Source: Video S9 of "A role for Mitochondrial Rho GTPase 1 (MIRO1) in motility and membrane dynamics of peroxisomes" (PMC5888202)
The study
MIRO1 is known as an adaptor linking kinesin and dynein microtubule motors to mitochondria. The authors put a version of MIRO1 exclusively on peroxisomes (Myc-MIRO1Pex, its tail replaced by a PEX26/ALDP fragment) and test what this does to peroxisomes in COS-7 cells and in human skin fibroblasts from healthy and patient donors.

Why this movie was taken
It is a close-up, cut out of a whole-cell movie (Video S6), of a living PEX5-deficient patient skin fibroblast expressing Myc-MIRO1Pex. These cells cannot import peroxisomal matrix proteins normally, and their peroxisomes are metabolically inactive. Green is EGFP-ACBD5 TMD-T, a marker of the peroxisomal membrane; MIRO1 itself and microtubules are not shown. Single panel, spinning-disk microscopy at 37°C; stacks of 9 planes (0.5 µm, 100 ms exposure per plane) taken in a continuous stream. The exact interval between frames is not stated; the caption says playback is 10× real speed. No clock is printed. Scale bar 5 µm.

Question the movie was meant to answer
How do the shape and position of individual peroxisomes behave over time in PEX5-deficient cells carrying peroxisome-targeted MIRO1?

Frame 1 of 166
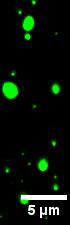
In this patient fibroblast, the peroxisomes are membrane compartments that cannot fill normally. PEX5 is the receptor that carries matrix enzymes into the lumen, so without it the organelles stay metabolically inactive. Membrane proteins arrive by a separate, PEX19-dependent route, which explains why the tail-anchored ACBD5 reporter still outlines them. Mammalian peroxisomes mostly jostle in the cytoplasm and only occasionally make long motor-driven runs along microtubules. They multiply by extending a membrane tubule that constricts and divides. Placing MIRO1 on their surface should recruit more kinesin and dynein, and the experiment asks whether the resulting pull only relocates these organelles or also draws out their membrane, even without metabolic activity.

At the start, the population is sparse and very uneven: a few rounded or slightly oval bodies about 1–2 µm across lie among dots of roughly half a micron or less, though saturated signal probably exaggerates the largest and hides their lumen. Enlarged, scarce peroxisomes are typical of import-deficient cells. No peroxisome shows a clear tubule yet. One small peroxisome sits almost against a large one, but this frame cannot tell whether they share membrane, are tethered, or are merely neighbours.

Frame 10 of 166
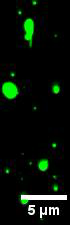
The large peroxisome beside the small one has begun to deform under what looks like a local pull on its membrane. It stays oval through most of the interval, then abruptly narrows and stretches toward its small neighbour. By the next moment a thin tubule extends roughly 0.7 µm past that neighbour. Because the body slims as it lengthens, existing membrane is probably being redrawn, since growth by lipid supply should be slower. If each stack takes about a second, the tip speed fits microtubule motors, plausibly recruited by MIRO1, although neither is visible and a push by a growing microtubule remains possible.

The small peroxisome hardly moves, and the tubule passes along its side, so it does not appear to be the cargo leading the pull. Their outlines now merge, but overlap is enough to explain that without fusion. Most other peroxisomes only jostle, so the force acts on individual organelles; an inactive peroxisome can evidently still be drawn out.

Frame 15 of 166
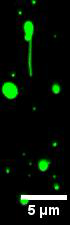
The large peroxisome is still being drawn into a single long membrane tubule, now about 3.8 µm long and uniformly thin, with no constriction along it. The tip advances in every frame, from about 0.7 µm per frame at first to about 0.5 µm by the end. If a stack takes roughly 0.9 s, that is 0.5–0.8 µm/s. This fits motors walking along a microtubule and is faster than microtubules usually grow in cells, which weakens the push explanation. Without a visible track, kinesin and dynein cannot be told apart.

The parent body shifts about 0.3 µm toward the pull and shortens slightly, suggesting it yields membrane under tension. The final slowing may reflect rising resistance, though one or two frames are thin evidence. The tubule's distal end now bends, perhaps following a curved track.

A lower rounded peroxisome also gains a stubby protrusion, which could be another early tubule or a tiny neighbour. Most others merely jostle.

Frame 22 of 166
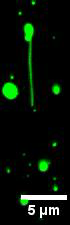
The pull on this peroxisome continues without a pause, and its membrane tubule nearly doubles to about 7 µm. The tip advances roughly 0.5 µm per frame at first, then settles near 0.4 µm. At the assumed 0.9 s per stack that is about 0.5–0.6 µm/s, still in the range of microtubule motors. The mild slowing fits rising membrane tension, but nothing stalls or slips back, so the motors probably still have force to spare.

The parent body shortens slightly and creeps only about 0.2 µm after the tip. Drag or tethering probably holds it while it gives up membrane. The tubule stays thin and unbeaded, with no sign of constriction or division.

A tiny peroxisome now lies just ahead of the tip, but it was already there and has barely drifted, so it is not leading the pull. The lower peroxisome's protrusion has not lengthened, which now favours a small neighbour over an early tubule.

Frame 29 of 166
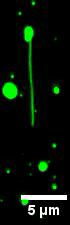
The long peroxisome is still giving up membrane to its tubule, which grows from about 7 to 9 µm without pausing, though its tip now advances only about 0.3 µm per frame. At the assumed 0.9 s per stack that is roughly 0.35 µm/s, slow for unloaded motors but plausible for motors pulling against membrane tension and drag. It also nears known microtubule growth rates, so a tip carried by a growing microtubule, which I discounted earlier, is possible again.

The parent's rear moves about 0.3 µm forward while its tubule end barely shifts, and its waist smooths out. This fits membrane being drained into the tubule, although the small neighbour could simply be hidden in the overlap. The tubule shows no constriction and passes the tiny peroxisome ahead of it without carrying it along.

A tiny peroxisome appears at the edge of the large round one and separates slightly; emergence from behind it is as likely as budding.

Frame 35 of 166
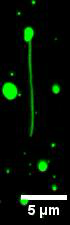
The tubule is still being drawn out, but ever more slowly: it reaches about 10 µm as its tip gains roughly 1.1 µm in six frames, just under 0.2 µm per frame. At the assumed 0.9 s per stack that is about 0.2 µm/s, well below the early speed. Motors pulling against rising membrane tension and drag could explain this; so could a tip attached to a growing microtubule end, whose usual speeds now match better. The distal part curves to one side while the older length largely keeps its course, as if the tip were following a bent track.

The parent body barely changes, so this interval does not show where the added membrane comes from. The tubule remains unconstricted, with no sign of fission.

The tiny peroxisome beside the large round one closes up to it, then moves slightly away again. This favours a separate neighbour in jostling or brief contact over a bud, though a thin, dim connection cannot be excluded.

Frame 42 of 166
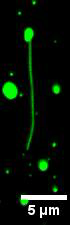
The tubule is still being drawn from its parent peroxisome, but the deceleration has levelled off. The tip gains about 1.5 µm in seven frames, roughly 0.2 µm per frame with little variation, bringing the tubule to nearly 12 µm. At the assumed 0.9 s per stack that is about 0.23 µm/s. A steady pace suits a tip riding a growing microtubule end, but motors could also hold it: where membrane is still available, the force to lengthen a tube depends only weakly on its length.

The distal bend stays almost in place while the tip advances beyond it at an angle, strengthening the idea of a curved track, although anchoring at the bend would look similar. The parent barely changes and the tubule remains unconstricted. A dim peroxisome ahead is now about 0.7 µm from the tip and has hardly moved, so it is not leading the pull.

The tiny peroxisome beside the large round one keeps a dark gap, further favouring a separate neighbour over a bud.

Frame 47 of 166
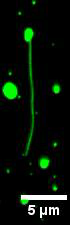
The tubule is still lengthening, but extension has weakened again. The tip gains about 0.65 µm over five frames, and almost none in the last step, bringing the tubule to roughly 12.5 µm. That is near 0.15 µm/s at the assumed 0.9 s per stack, so my earlier reading that the deceleration had levelled off was premature. Loaded motors or a slowing microtubule end could both explain it; one still frame does not establish a stall. The tip now lies beside the dim peroxisome that was ahead of it. That neighbour has barely moved, so contact is possible but neither capture nor fusion is shown. The tubule remains unconstricted.

The lower rounded peroxisome shifts about 0.25 µm toward its tiny neighbour until their outlines merge into a corner, supporting two organelles meeting over a new tubule. The tiny peroxisome beside the large round one also closes its gap again. Such repeated approaches suggest jostling or loose tethering; at this resolution, membrane fusion cannot be inferred.

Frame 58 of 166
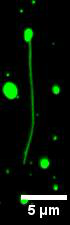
The tubule is close to its limit but has not stopped. Its tip gains roughly 0.5 µm over the first four frames, nearly halts for about three, then resumes at just under 0.1 µm per frame, reaching about 13.5 µm. The end holds its position through the near-halt, so whatever holds it bears the membrane tension. Motors near stall or a microtubule end that pauses and regrows would both look like this. The parent stays almost unchanged and the tubule unconstricted, so there is still no sign of division.

The tip outruns the dim peroxisome beside it, which stays behind against the tubule's flank, arguing against capture by the tip.

On the lower rounded peroxisome, the corner becomes a short bump at another part of its edge, then disappears. A tiny neighbour rolling around it and out of view, or a brief protrusion that retracts, fits better than a sustained tubule; fusion cannot be excluded. A nearby small peroxisome moves about 0.7 µm in short steps opposite to the tip's direction, so movement here is not a uniform flow.

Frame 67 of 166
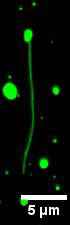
The pull on this peroxisome keeps going: its tip advances about 1.1 µm in nine frames with no clear pause, bringing the tubule to roughly 14.5 µm. My earlier view that it was close to its limit was therefore premature. At the assumed 0.9 s per stack this is about 0.13 µm/s, slightly faster than after the near-halt, and fits either loaded motors or a slowly growing microtubule end.

The newest stretch turns partly back toward the tubule's original direction, as if the tip were following another bend in its track. The faint peroxisome at the tubule's flank stays put while the tip moves on, again arguing against capture.

The parent barely changes. If the tubule is around 100 nm wide, each micrometre needs only about 0.3 µm² of membrane, so the body could supply it without visible shrinkage. No constriction appears; brief distal dimming recovers. Nearby small peroxisomes shift 0.2–0.6 µm in different directions, so the sustained pull remains specific to this organelle.

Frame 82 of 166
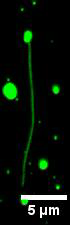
The tubule is still being drawn out, but more slowly than before: it gains about 1.3 µm in 15 frames, reaching roughly 15.5–16 µm. Nearly a third of that gain falls in the first two frames, although compression clips the faint tip there. The tip then barely moves for about three frames and afterwards creeps forward at about 0.08 µm per frame. Near 0.1 µm/s at the assumed 0.9 s per stack, this fits heavily loaded motors or a slowly growing microtubule end.

The parent peroxisome now responds: its body slides about 0.15 µm toward the tip, so tension is probably transmitted along the tubule against drag or tethering. The tubule straightens on either side of its main bend, which stays in place, suggesting taut membrane held at an anchor or track crossing there. No constriction appears.

Two small peroxisomes nearby drift about 0.3–0.5 µm in opposite directions, while the two beside the large round one wobble along its edge, consistent with jostling or loose tethering.

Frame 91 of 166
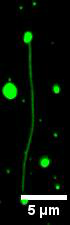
The tubule is still being pulled out, but in fits and starts: its tip barely moves for about three frames, gains roughly 0.35 µm over the next three, then creeps on. The total is about 0.5–0.6 µm, bringing the tubule to just over 16 µm at an average of roughly 0.07 µm/s (assuming 0.9 s per stack). Motors near stall or a microtubule end that pauses and regrows would both fit. The parent peroxisome follows by less than 0.1 µm, and no constriction appears. The dim peroxisome against the flank stays in place, so it is not carried along with the extending tip. The tip is nearing the scale bar, which may hide further growth.

One of the two tiny peroxisomes beside the large round one now leaves, moving about 0.7 µm away, mostly in the last few frames, with no visible membrane strand behind it. This further supports a separate neighbour that was briefly in contact or tethered. The lower rounded peroxisome shifts about 0.3 µm away from the tubule, so it is not being drawn along with it.

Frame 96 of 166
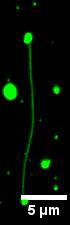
The tubule is still advancing at a crawl: its tip gains only about 0.2 µm in five frames, roughly 0.05 µm/s at the assumed 0.9 s per stack, and remains thin and unconstricted. The parent moves about 0.1 µm the same way, but so do the large round peroxisome and others not joined to the tubule. This shift therefore looks like shared cytoplasmic motion or slight drift, not evidence of pull, and it accounts for part of the tip's gain. The tip now almost touches the scale bar, so later growth may be hidden.

The lower rounded peroxisome regains a bump on the side away from the tubule. A corner appears, then sharpens over the last three frames into a knob of about 0.3 µm. This could be its tiny neighbour coming back into view or the membrane starting to be pulled outward. The earlier bump disappeared, so only continued lengthening would establish a second tubule. Near the parent, a small peroxisome jumps about 0.3 µm in one frame and then rests, consistent with a brief motor-driven step or a released tether.

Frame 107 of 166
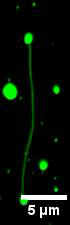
The long tubule appears to stop extending when it meets another peroxisome. Here the scale bar hides the tip as it closes its last visible 0.2 µm or so. In the uncropped movie of the same cell, however, the tip meets the rounded peroxisome just beyond within about two frames and then ends at its edge for the rest of the interval, with no tubule appearing past it. A motor or microtubule end halted by this obstacle, a tether between the two membranes, or a track that ends there would look alike; overlap cannot show fusion. The main bend stays in place and the parent peroxisome barely shifts, so the membrane is held at both ends and does not recoil. Brief distal dimming recovers within a frame or so, which argues against fission.

The lower rounded peroxisome loses its knob within about four frames, so it did not start a second tubule. A faint speck then appears on its opposite side, separated by a narrow gap, and wavers there. This fits a tiny neighbour moving around it, though a retracted protrusion plus another small peroxisome would look the same.

The tiny peroxisome that left the large round one moves about 0.4 µm back toward it, mostly late in the interval. Jostling or loose tethering therefore explains its excursion better than directed departure.

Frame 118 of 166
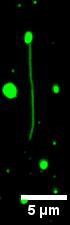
The long tubule abruptly loses its distal hold. In the uncropped movie of the same cell, the tip rests against the peroxisome behind the scale bar until two frames before the end. It then springs back at least 2 µm in one frame and nearly 4 µm in the next, leaving roughly 10.5 µm joined to the parent. At the assumed 0.9 s per stack that reaches about 4 µm/s, too fast for typical dynein transport or microtubule shrinkage. It is best explained by tensed membrane recoiling after a motor, tether, anchor or microtubule end lets go.

The remaining tubule becomes roughly half again as bright, consistent with membrane drawing back and widening it, while the parent's rear shifts about 0.15 µm away from the former pull. The tubule still follows the main bend, so it may be held there. Fission is less likely because no distal segment remains. The two dim specks left along the old path match the flank neighbour and a spot that already overlapped the tubule. The peroxisome that the tip had touched moves by less than 0.1 µm, so if the two were tethered, the link broke without dragging it.

Near the large round peroxisome, one tiny neighbour moves about 0.9 µm away, then rests, while the other returns to its edge.

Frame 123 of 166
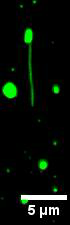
The tubule goes on collapsing into its parent peroxisome, so the loss of the distal hold was not followed by recapture. It shortens from about 10.4 to 6.8 µm in two phases: nearly 2 µm in the first frame, then 0.3–0.5 µm per frame. At the assumed 0.9 s per stack, that is about 2 µm/s falling to 0.4–0.5 µm/s. A decaying rate suits elastic membrane recoil slowed by drag; dynein could match the later phase but is unnecessary to explain it.

The tip slides past the main bend in the first frame, so my suggestion that the membrane was held there now looks wrong, or the hold was weak. The parent lengthens from about 1.35 to 1.7 µm, its rear moving away from the tubule while its tubule end stays put. Returning membrane and relief of the pull probably both contribute. No detached segment remains, again arguing against fission. The other peroxisomes only jostle, so this recoil is specific to the stretched organelle.

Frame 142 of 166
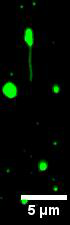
The tubule is still draining back into its parent peroxisome, but the recoil is running down. It shortens from about 6.8 to 3.8 µm, with its tip retreating 0.35–0.4 µm per frame at first and only about 0.05–0.1 µm per frame over the last dozen. At the assumed 0.9 s per stack, that is roughly 0.4 falling to under 0.1 µm/s. This smooth decline fits a passive return better than steady dynein transport. Drag alone should ease as the tubule shortens, so I now think the driving tension is also fading, or a few remaining motors or contacts resist.

The parent lengthens from about 1.7 to 2.05 µm, as its tubule end broadens into a taper while its rear stays put. Returning membrane probably accumulates there, although the small neighbour may add to that outline. No fragment separates, so the extension ends in reabsorption so far, not division.

The tiny peroxisome near the large round one drifts about 0.5 µm toward it with a step back, again consistent with jostling.

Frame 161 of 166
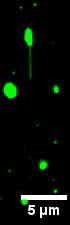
The recoil has almost stopped with a tubule still in place, so my description of the extension as ending in reabsorption now looks premature. Over 19 frames the tip retreats only about 0.2 µm, leaving roughly 3.6 µm of tubule. That averages about 0.01 µm/s at the assumed 0.9 s per stack, far slower than before, and the parent peroxisome keeps its length of about 2.05 µm.

A membrane tube normally needs a force at its tip to stay extended. The slight waviness of the tubule also smooths into a nearly straight line while the tip holds, which favours residual tension against a new hold, perhaps a few MIRO1-recruited motors or a microtubule contact, over slack membrane. Curvature-stabilising proteins such as PEX11β could also preserve it. It remains unconstricted and attached, with no sign of division.

The other peroxisomes shift by 0.3 µm or less in differing directions, consistent with jostling.

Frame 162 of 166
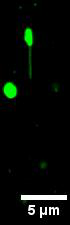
The long peroxisome does not visibly change in this single step. Its remaining tubule still extends about 3.6 µm with the tip in place, and the parent body keeps its shape, so the residual extension holds without further recoil, new pull or division.

Several separate peroxisomes, including the lower rounded one, fade together within one frame, while the parent, its tubule and the large round peroxisome stay bright. This is almost certainly not degradation or loss of membrane marker: pexophagy takes far longer and would not strike scattered organelles at once. Bleaching or a weaker exposure should also have dimmed the faint tubule. A focus shift or an incomplete stack, with some optical planes missing, fits better. If so, the tubule, its parent and the large round peroxisome probably lie at a similar depth, with the faded peroxisomes mostly at another level of the cell. Their movement cannot be judged here.

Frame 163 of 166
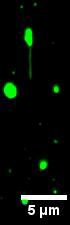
The peroxisomes that faded one frame ago are back at full brightness, in essentially the same positions and with similar outlines. Their membranes therefore never lost the ACBD5 reporter, and neither degradation nor bleaching can explain the dip, since neither would reverse in a single step. This supports the earlier reading of a momentary focus shift or incomplete stack. The tubule, its parent and the large round peroxisome kept their signal throughout, so they probably share a depth that was still sampled.

The stretched peroxisome itself does not visibly change. Its tubule remains attached at about 3.6 µm, thin and without a clear constriction, and the parent keeps its length of about 2 µm. The residual extension thus still holds, with no resumed pull, further recoil or division. A few faint specks sit 0.1–0.3 µm from where dim spots lay before, but the change in imaging makes such small shifts unreliable as evidence of movement.

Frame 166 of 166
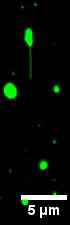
The stretched peroxisome ends the movie still holding its residual extension: the tubule stays attached, unconstricted and about 3.6 µm long, and the parent keeps its length of about 2 µm. The tubule remains nearly straight throughout with its tip in place. That fits membrane still held under weak tension, with no new pull or division.

The small peroxisomes move by about 0.1–0.2 µm. The one near the scale bar takes two short steps the same way, then rests partly hidden, while another wobbles back and forth. This fits jostling in the cytoplasm, although brief motor contact is possible.

Over the whole movie, one import-deficient, inactive peroxisome was drawn out to over 16 µm, recoiled and kept a short tubule without visible fission, while its neighbours mostly jostled. Membrane elongation therefore does not require matrix import or metabolic activity. Motors recruited by MIRO1 are a plausible source of the force, but this movie, without motors, microtubules or a control cell, cannot prove it.

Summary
This patient fibroblast's peroxisomes cannot import matrix proteins through PEX5, but they keep a membrane carrying the ACBD5 reporter. Peroxisome-targeted MIRO1 should recruit microtubule motors to it. Times assume 0.9 s per stack, about 150 s in all.

Within the first 9 s (frames 1–10), one rounded peroxisome narrows and sends out a thin tubule. Its tip first moves at 0.5–0.8 µm/s, within the motor range, then slows as load probably rises. The tubule reaches about 10 µm by 32 s and over 16 µm by 82 s, bending twice, probably along a curved track. The uncropped movie of the cell shows that the tip then meets another peroxisome hidden by the scale bar (about frame 98) and stays there for some 17 s. At about 105 s (frames 116–118) it loses its hold and the tubule recoils roughly 6 µm, at up to about 4 µm/s. Retraction then fades, from 6.8 µm at frame 123 to 3.8 µm at frame 142, and about 3.6 µm remains to the end. No fission is visible. The parent's rear moves nearly 2 µm toward the pull, mostly early, and returns about 0.5 µm after release. The other peroxisomes mostly jostle or make short steps.

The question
In shape, one peroxisome changes from oval to a body with a long, unconstricted tubule, then partly retracts (frames 10–116, 116–142 and 142–166). In position, its body moves modestly and most neighbours stay within a micrometre or so, so here membrane is drawn out far more than whole organelles are relocated.

The movie answers clearly how these individual peroxisomes behaved, and shows that an import-deficient peroxisome can elongate greatly and reversibly. It answers only partly whether MIRO1 is responsible. The companion control, one PEX5-deficient cell without MIRO1Pex, shows small peroxisomes making directed runs but no comparable long tubule, which favours a MIRO1 effect. But that is one cell filmed for half as many frames as the whole MIRO1Pex cell, motors and microtubules are unseen, and this is a selected close-up.

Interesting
1. Contact, rapid recoil, then arrest. The tip stops at another peroxisome and lets go without dragging it, so whether this was an obstacle, a tether or the end of a track is open. The jump back points to released membrane tension, and the lasting 3.6 µm stub to a residual hold, PEX14 binding to microtubules, as proposed for elongated peroxisomes (PMC8853631), or curvature-stabilising PEX11β. I am fairly confident of recoil, unsure about the stub. Laser-cutting tubules, imaging labelled microtubules and depleting PEX11β would test this.

2. Only one peroxisome elongates in this crop, but the behaviour is not unique to it. Elsewhere in the same cell, a tubule of about 5 µm collapses within a few frames, another grows to roughly 9 µm and reaches a further peroxisome, and a thick elongated one breaks into separate bodies, apparently by fission. Why some tubulate is a guess: motor number, microtubule contact or membrane slack. Miro1 also restrains Drp1-dependent fission (PMC7001505), which might help a tubule stay whole. MIRO1, motors, tracks and Drp1 could be imaged together.

3. The parent appears to supply and recover the tubule's membrane. Its bright outline, including the small neighbour, loses about 60% of its area during extension (frames 10–116), against roughly 20–30% for the larger neighbours. It then regains much of this during recoil while theirs shrink further. That general shrinkage is probably bleaching, so much of the parent's lasting narrowing (about 1.2 to 0.85 µm) may be too. Its small neighbour held the same distance through the preceding 80 s or so and never reappears separately, so it may have been tethered or part of the same organelle. Confidence is fair for the membrane exchange and low for the neighbour. Unsaturated super-resolution volumes, correlative electron microscopy and photoactivating the neighbour's membrane would distinguish these.

